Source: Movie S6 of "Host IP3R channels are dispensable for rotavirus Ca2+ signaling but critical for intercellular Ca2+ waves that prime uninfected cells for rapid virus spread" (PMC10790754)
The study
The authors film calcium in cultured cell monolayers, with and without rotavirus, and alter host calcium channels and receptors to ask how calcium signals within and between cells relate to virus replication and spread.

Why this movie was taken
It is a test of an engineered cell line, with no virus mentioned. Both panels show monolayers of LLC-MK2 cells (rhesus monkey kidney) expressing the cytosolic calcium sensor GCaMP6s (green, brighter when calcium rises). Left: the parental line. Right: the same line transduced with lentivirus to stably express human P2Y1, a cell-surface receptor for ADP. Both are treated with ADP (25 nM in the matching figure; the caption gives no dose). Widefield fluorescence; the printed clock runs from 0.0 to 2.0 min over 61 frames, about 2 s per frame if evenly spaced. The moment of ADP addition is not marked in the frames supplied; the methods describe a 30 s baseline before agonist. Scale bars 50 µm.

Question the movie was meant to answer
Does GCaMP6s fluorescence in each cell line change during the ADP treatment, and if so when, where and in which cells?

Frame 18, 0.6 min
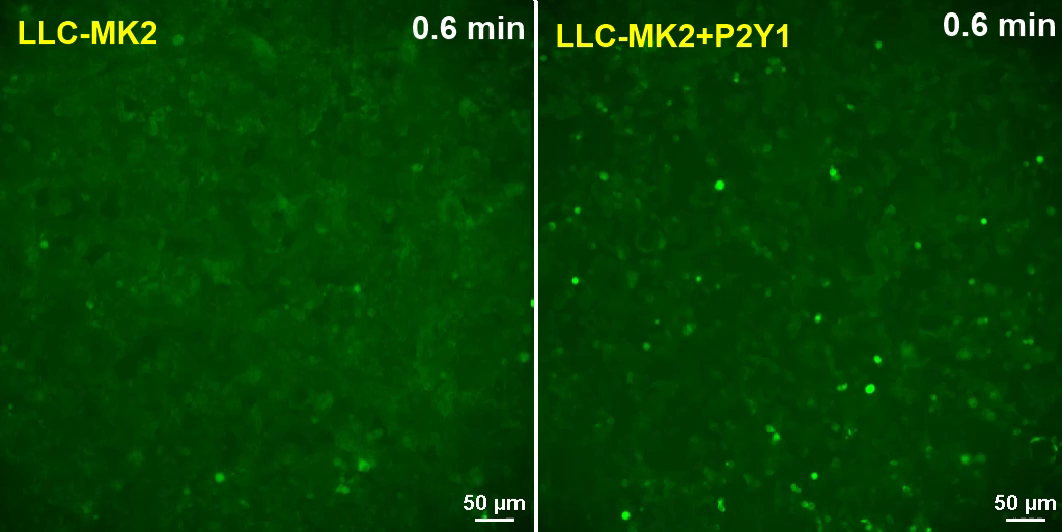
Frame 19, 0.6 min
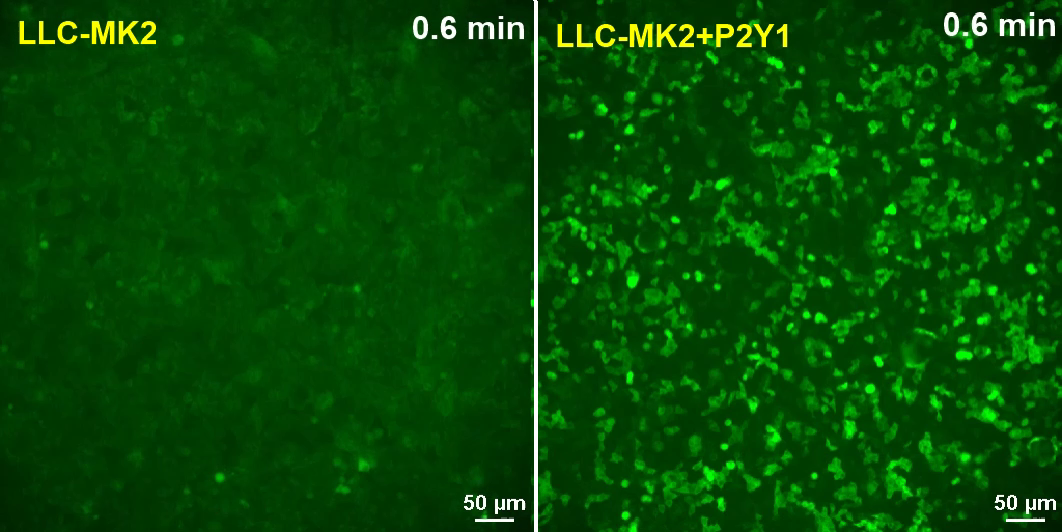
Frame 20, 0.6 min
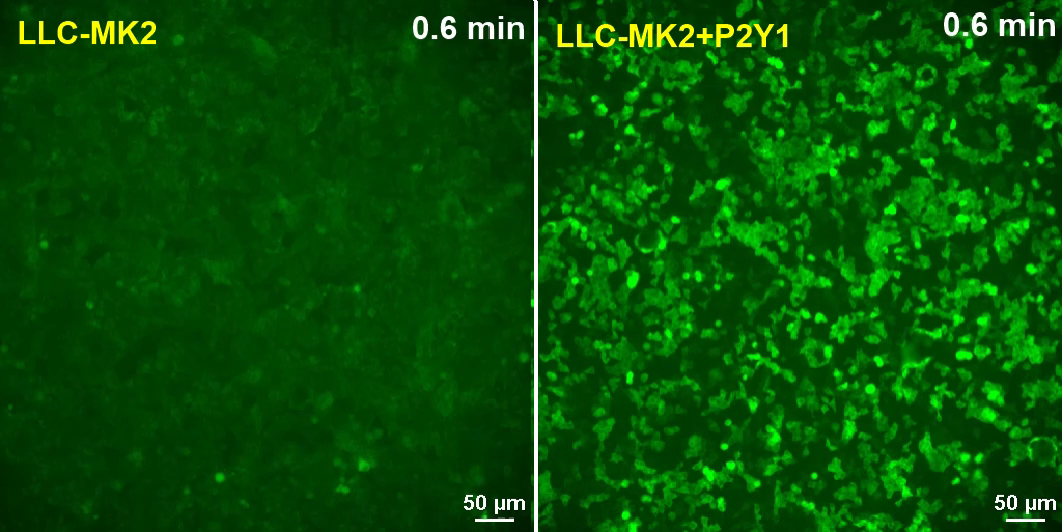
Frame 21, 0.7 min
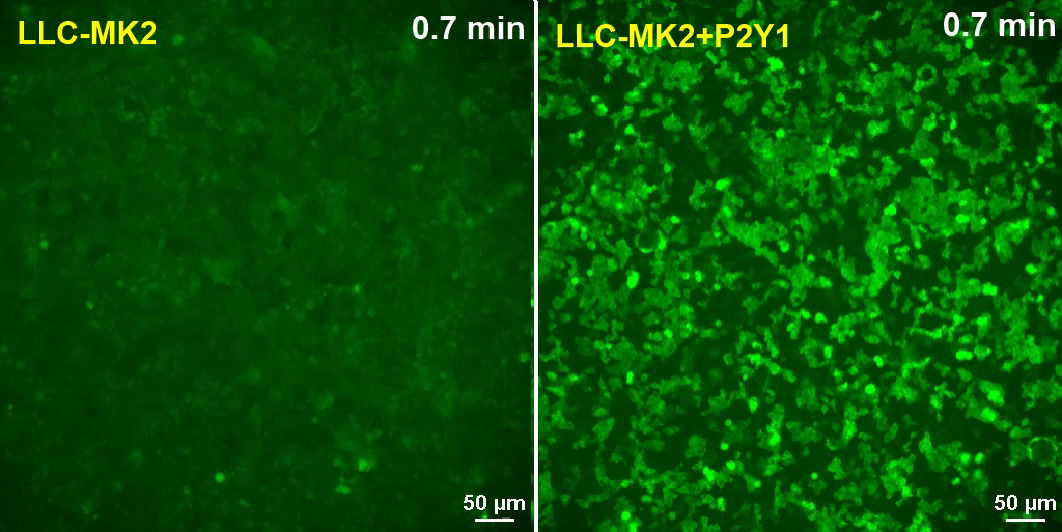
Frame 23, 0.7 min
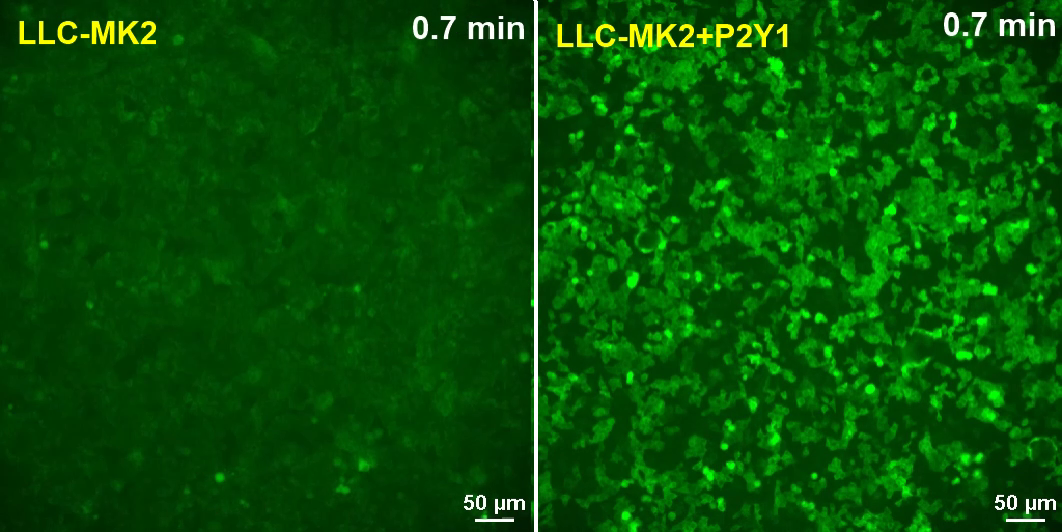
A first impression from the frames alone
The earliest cells to respond to ADP appear to be the ones that fire again first and most strongly. Frames: most of the few new bright sites in frame 18 that can be matched by position are prominent again later. One upper-left close-up cell and one of the left-hand pair relight by frame 32, the touching pair by frame 35, and others in the left and lower panel by frames 37 to 42. Many broad-patch cells that joined in frames 20 to 21 do not clearly return. The notes describe early responders and repeat firing separately but do not link them. Knowledge: in other cells, short latency and faster IP3-driven oscillation both accompany stronger agonist drive. Inference: a stable cell property, such as P2Y1 level, store content or IP3 receptor sensitivity, may set both latency and repetition. Compact cells are also easier to see, so detection bias is the main rival.

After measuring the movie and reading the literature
Fastest cells to answer ADP fire again
In one film of monkey kidney cells given an ADP receptor, 130 of the 174 fastest-responding cell regions showed a second calcium rise within the next minute and a half, against 8 of 305 regions that were only a second or two slower.

What is missing comes first: no cell was stained for P2Y1, ADP was added once, and no other movie could repeat the test (S3 is 84-97% clipped, S7 has no timed ADP). So the cause, and the idea of a stable cell property, are untested. What follows is a pattern in one field of one film.

ADP lights the P2Y1 line within seconds; the signal fades and some cells light again. The first reader saw that the few cells bright in frame 18 seemed to come back. Across 805 responding regions this is real. Of 33 already bright in frame 18, 32 re-fired, against 34 of 99 draws (26 of 82 distinct regions) matched for peak, area, crowding, baseline and place. The boldest count is wider: 130 of 174 regions reaching half peak before frame 18.5 re-fired, 105 of 253 in the next half frame, and 8 of 305 between frames 19 and 20.5. The order holds at four thresholds. The rank correlation is -0.70, -0.58 to -0.67 after adjustment, and near zero when shuffled within strata. It holds in every area class, in isolated regions, in each half of the field and in regions already dim by frame 36. Detection bias does not explain it, and compactness is not the key.

The title's 'first and most strongly' is only partly right. Of 251 re-firers, 219 were not in the frame 18 set. That set supplied 8 of the first 30 re-firers and 6 of the 33 strongest, and among re-firers latency predicts timing weakly (rho 0.28). Early response forecasts whether, better than when.

The likeliest reason is uneven drive through P2Y1 and IP3 or uneven store excitability. The P2Y1 line was transduced at MOI 10 and selected, with no cloning described, unlike the knock-out line. But first-peak size relates only weakly to latency, local ADP access is not excluded, and slow cells, which also decay slowly, may re-fire after the film ends. Onset time carries more of the link than rise time, though 2 s frames separate them poorly.

Fig 7D shows the second hump as a mean trace only; the captions and Methods add no single-cell analysis. The nearest opened paper, PMC5199124, describes differing latency and decay after ATP but, in the part read, not this link. I rate it a real pattern of an expected kind. Staining P2Y1 and a second pulse after washout would decide the cause.

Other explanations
1. Detection bias for compact bright cells: about 3%; holds in all area classes, matched and isolated regions.
2. Merged regions or neighbour glow slowing the rise and smearing re-firing: about 8%. Against: isolated -0.71, homogeneous -0.62, ring re-rise 0-6%. Segmentation was not checked by hand, and neighbour latencies do correlate (0.23).
3. Longer period or slow decay in slow cells, so re-firing falls after the film ends: partly true. Decay itself tracks re-rise (-0.50). Decayed regions still give -0.72. 'Never re-fire' is not shown.
4. Earlier or higher ADP reaching some cells: about 20%. Against: strata by place -0.63 and x unrelated. For: latency falls with y (-0.21) and onset time carries most of the link. Micro-scale access is not tested.
5. Store content, IP3R or SERCA differences: not separable from receptor level.
6. Spontaneous activity: no link with baseline variation (-0.02, 0.01), though the baseline is only 30 s.

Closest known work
Nearest: PMC5199124 (opened). ATP on many single cells; measures time to half maximum, decay and final level, finds wide differences without spatial correlation, and proposes distinct cell states. Same: purinergic kinetics differ from cell to cell. Left as new: a count linking early first response to later re-firing, in a P2Y1 line at 25 nM ADP; I read only part of that paper.
PMC12373179 (opened): HEK293 spike trains, wide cell variability of intervals, receptor density among candidate causes; no latency predictor in passages read.
PMC10754692 (opened): model in which drive and store set the first interval and later ones; no population test in passages read.
PMC5646906 (opened): heterogeneous agonist spike trains; no latency link in passages read.
Ten searches found no closer paper. Older hepatocyte and salivary gland work on latency and oscillation is remembered, not checked, so the general link may already be in print.

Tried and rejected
First peak-picking pass (prominence 12) undercounted plateau-like re-firing (19% vs 31%) but gave the same direction for whether cells re-fire, and no link with timing. Regions crossing after frame 20.5 have an ill-defined first response and false early re-fires; dropped for timing only, kept in the main counts. S3 correlations (0.27, 0.36; then 0.14 or absent after event alignment) rejected because of clipping. S7 half-to-half correlation of rise counts (0.76) not used: brightness alone could cause it.

